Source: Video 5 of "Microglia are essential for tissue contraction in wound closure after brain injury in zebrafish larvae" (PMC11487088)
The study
The authors stab the optic tectum of anaesthetised 4-day-old zebrafish larvae with a fine insect pin, film the living brain over the following hours, and ask how the wound closes and what part, if any, microglia (the resident immune cells of the brain) play in it.

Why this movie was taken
It is part of the fast, high-magnification live imaging of microglia and their surroundings in the injured tectum, started at about 6 h after injury. The larva is Tg(her4.3:GFP-F); Tg(mpeg1:mCherry): green is membrane-bound GFP in astrocytic processes (the fine branches of radial glia), red is mCherry in microglia. Confocal imaging, one two-colour panel, no drug treatment mentioned. There are 4 frames, 25 s apart; the printed clock runs from 00:00 to 01:16 (read as min:s). No scale bar is given for this movie, and whether it is a single plane or a projection is not stated.

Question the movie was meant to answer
How do a microglial cell and the astrocytic processes around it behave relative to each other, in shape and position, over about a minute?

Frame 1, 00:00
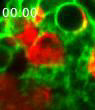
In the larval tectum, radial glia do much of the work of astrocytes: their fine branches run between neurons and wrap them, and her4.3-driven membrane GFP outlines that mesh here. Microglia, carrying mCherry, live within it. In other settings they extend processes toward damage, engulf dying cells and digest them in large vacuoles. After a stab, tissue must be cleared and the gap closed, and microglia might contribute by clearing debris, signalling to the glia or physically pulling on their processes. Filming both cell types over a minute tests whether they move and change shape together.

At about 6 h after injury, the central microglial profile is thick and rounded rather than finely branched. That fits a phagocytic cell, but does not by itself show a response to the wound, because tectal microglia around neurogenic zones are amoeboid in uninjured young zebrafish too (PMC8501082). Its mCherry-poor pocket is probably a phagosome or vacuole, though it could be the nucleus. A second, angular mCherry body lies against it, and a thin GFP-containing strand runs along the seam, so astrocytic membrane is probably sandwiched between two cells or two lobes of one. GFP also borders the lower, flattened side of the microglia. Nearby, astrocytic membrane encloses a round unlabelled space, with an mCherry crescent against one side. The space could be a cell body, a fluid-filled cavity or a vessel, since her4.3-positive glia lie close to brain vessels (PMC11342778). These contacts show closeness; a single frame cannot show adhesion or pulling.

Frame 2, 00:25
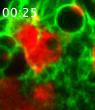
The microglia are remodelling their surfaces within 25 s, and the astrocytic membrane against them is changing shape too. The central profile has lost its broad, flat base: its far lower corner has pulled in, and a short, blunt protrusion now pushes into the glial mesh beneath, with GFP-containing membrane along its flanks. GFP-labelled processes occupy the vacated corner. The adjoining mCherry body has rounded up and presses more broadly against its neighbour, while the strand between them has shifted from a straight diagonal to a curve following the rounded lobe. Astrocytic membrane therefore follows the microglial contour here, but passive displacement would look the same as adhesion and pulling.

This speed suits actin assembly and actomyosin contraction at the microglial cortex. The distant glial mesh has not shifted, so the changes are not sample drift, though a small focus change may contribute, particularly beneath the mesh, where a faint mCherry profile has become much larger and brighter. The pocket persists, rounder and displaced, still compatible with a vacuole. At the round unlabelled space, the mCherry crescent now lies about 70 degrees farther around the rim and bulges slightly into the space, while the rest of the rim keeps its size. Either one microglial process slid along the rim or one withdrew as another extended.

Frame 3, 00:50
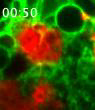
The central microglia has withdrawn the blunt protrusion seen 25 s earlier, and its base is broad and nearly flat again, so this protrusion lasted less than about 50 s, probably built and dismantled by cortical actin. As it retracts, astrocytic membrane stays against it: a GFP-rich band now lines the new base, brightest about where the protrusion was rooted, and a thin strand runs from that spot toward the smaller microglial profile below. The strand carries faint mCherry as well as GFP. It could therefore be a microglial retraction fibre or process with glial membrane along it, or glial membrane drawn taut by an attached, retracting microglia with some blurred mCherry; the second reading would favour adhesion over simple displacement. A process entering focus is also possible.

Between the two lobes, the GFP-containing strand has become a wedge, broad at the outer edge and tapering inward, so the astrocytic membrane is still pinched there and reshaped with them. The pocket has shifted and partly filled with mCherry signal, by vacuole movement or a focus change. At the round unlabelled space, the mCherry signal has reversed direction, coming back about 40 degrees toward its starting side as a compact spot that tapers outward along a glial branch. The microglial process thus moves to and fro along the glia, or different processes touch the rim in turn, and the rim stays round.

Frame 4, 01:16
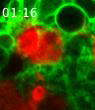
The microglia's broad base holds its shape while its contacts with the glia keep rearranging. Astrocytic membrane still lines the base, but its bright focus of mixed signal has faded and the thin strand below is no longer continuous. A short mCherry segment now lies along that path, where GFP is weak, above the smaller, more compact microglial profile. This favours a microglial process or retraction fibre, so the case for taut glial membrane is weaker, although a strand that detached or left focus remains possible.

Between the lobes, the GFP-containing wedge has straightened and shifted toward the brighter lobe; its outer end is still broad, and its tail now reaches farther inward as a thin seam, so the astrocytic membrane remains pinched there. At the round unlabelled space, the microglia has almost entirely given up its contact: mCherry has left the side junction, and only a thin trace runs along the lower flank toward a neighbouring microglial profile, probably a withdrawing or redeployed process. The rim bulges only slightly on the side that was vacated.

Over 76 s, microglia and astrocytic membrane stay in close contact around the central cell and reshape together at several borders. That fits adhesion, but does not prove pulling.

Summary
In the injured tectum, microglia with thick, rounded bodies lie within a mesh of astrocytic processes, the fine radial glial branches. Microglia reshape their surfaces within tens of seconds, probably through cortical actomyosin, and the astrocytic membrane at their borders changes shape with them.

At 00:00 the central microglial profile has a flat, GFP-bordered base, and a thin astrocytic strand separates it from a second mCherry lobe. By 00:25 it has withdrawn one lower corner and pushed a blunt protrusion into the mesh, while the strand curves around the rounding lobe. By 00:50 the protrusion is gone, GFP-containing membrane lines the new base, and a thin strand carrying both labels runs toward a smaller microglial profile. By 01:16 the base has held its shape but that strand is interrupted, with mCherry along its path, and the wedge of membrane between the lobes has straightened and reaches farther inward. At a GFP-rimmed round space, mCherry signal moves one way around the rim (00:25), comes part of the way back (00:50) and is almost gone by 01:16, while the rim stays nearly round.

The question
The movie answers the question partly. Microglia and astrocytic processes around the central cell stay closely apposed and reshape together over 76 s. The strand between the lobes goes from straight (00:00) to curved (00:25), wedge-shaped (00:50) and a straighter wedge with a longer, thin tail (01:16), and glial membrane follows the base as it changes from 00:25 to 00:50. The coupling is not uniform: at the round space, the microglial contact moves to and fro and then leaves while the glial rim changes only slightly.

The movie does not show which cell drives the changes. The surrounding mesh does not drift, but adhesion with pulling, passive displacement and focus shifts all remain possible, because four frames 25 s apart cannot track individual processes, and blur mixes the two labels at borders.

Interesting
1. Astrocytic membrane stays pinched between two mCherry lobes in every frame. It could separate two microglia, or one microglia could be folding around a glial process, perhaps to engulf it. Confidence is moderate for the pinching and low for engulfment. Volumetric imaging with mosaic microglial labelling and a lysosomal marker would distinguish these.

2. The smaller microglial profile grows from a faint patch at 00:00 into a bright body by 00:25 and becomes compact and ring-like by 00:50, with a dimmer centre that persists at 01:16. It could be a process tip closing around cargo, or a vacuole-bearing piece linked to the central cell. Confidence is low, since movement through the focal plane could produce this. A PI3P or Lamp1 reporter in fast z-stacks would test it.

3. The rim of the round space bulges slightly on the microglial side at 01:16, after the mCherry signal has left the side junction; at 00:25, the mCherry crescent had bulged slightly into the space. The microglial contact may have been holding the rim in, or the rim may be under tension from its attached glial branches. Confidence is low, because the displacements are close to the resolution of the images. Laser-cutting a branch or the microglial process and measuring recoil would test this.

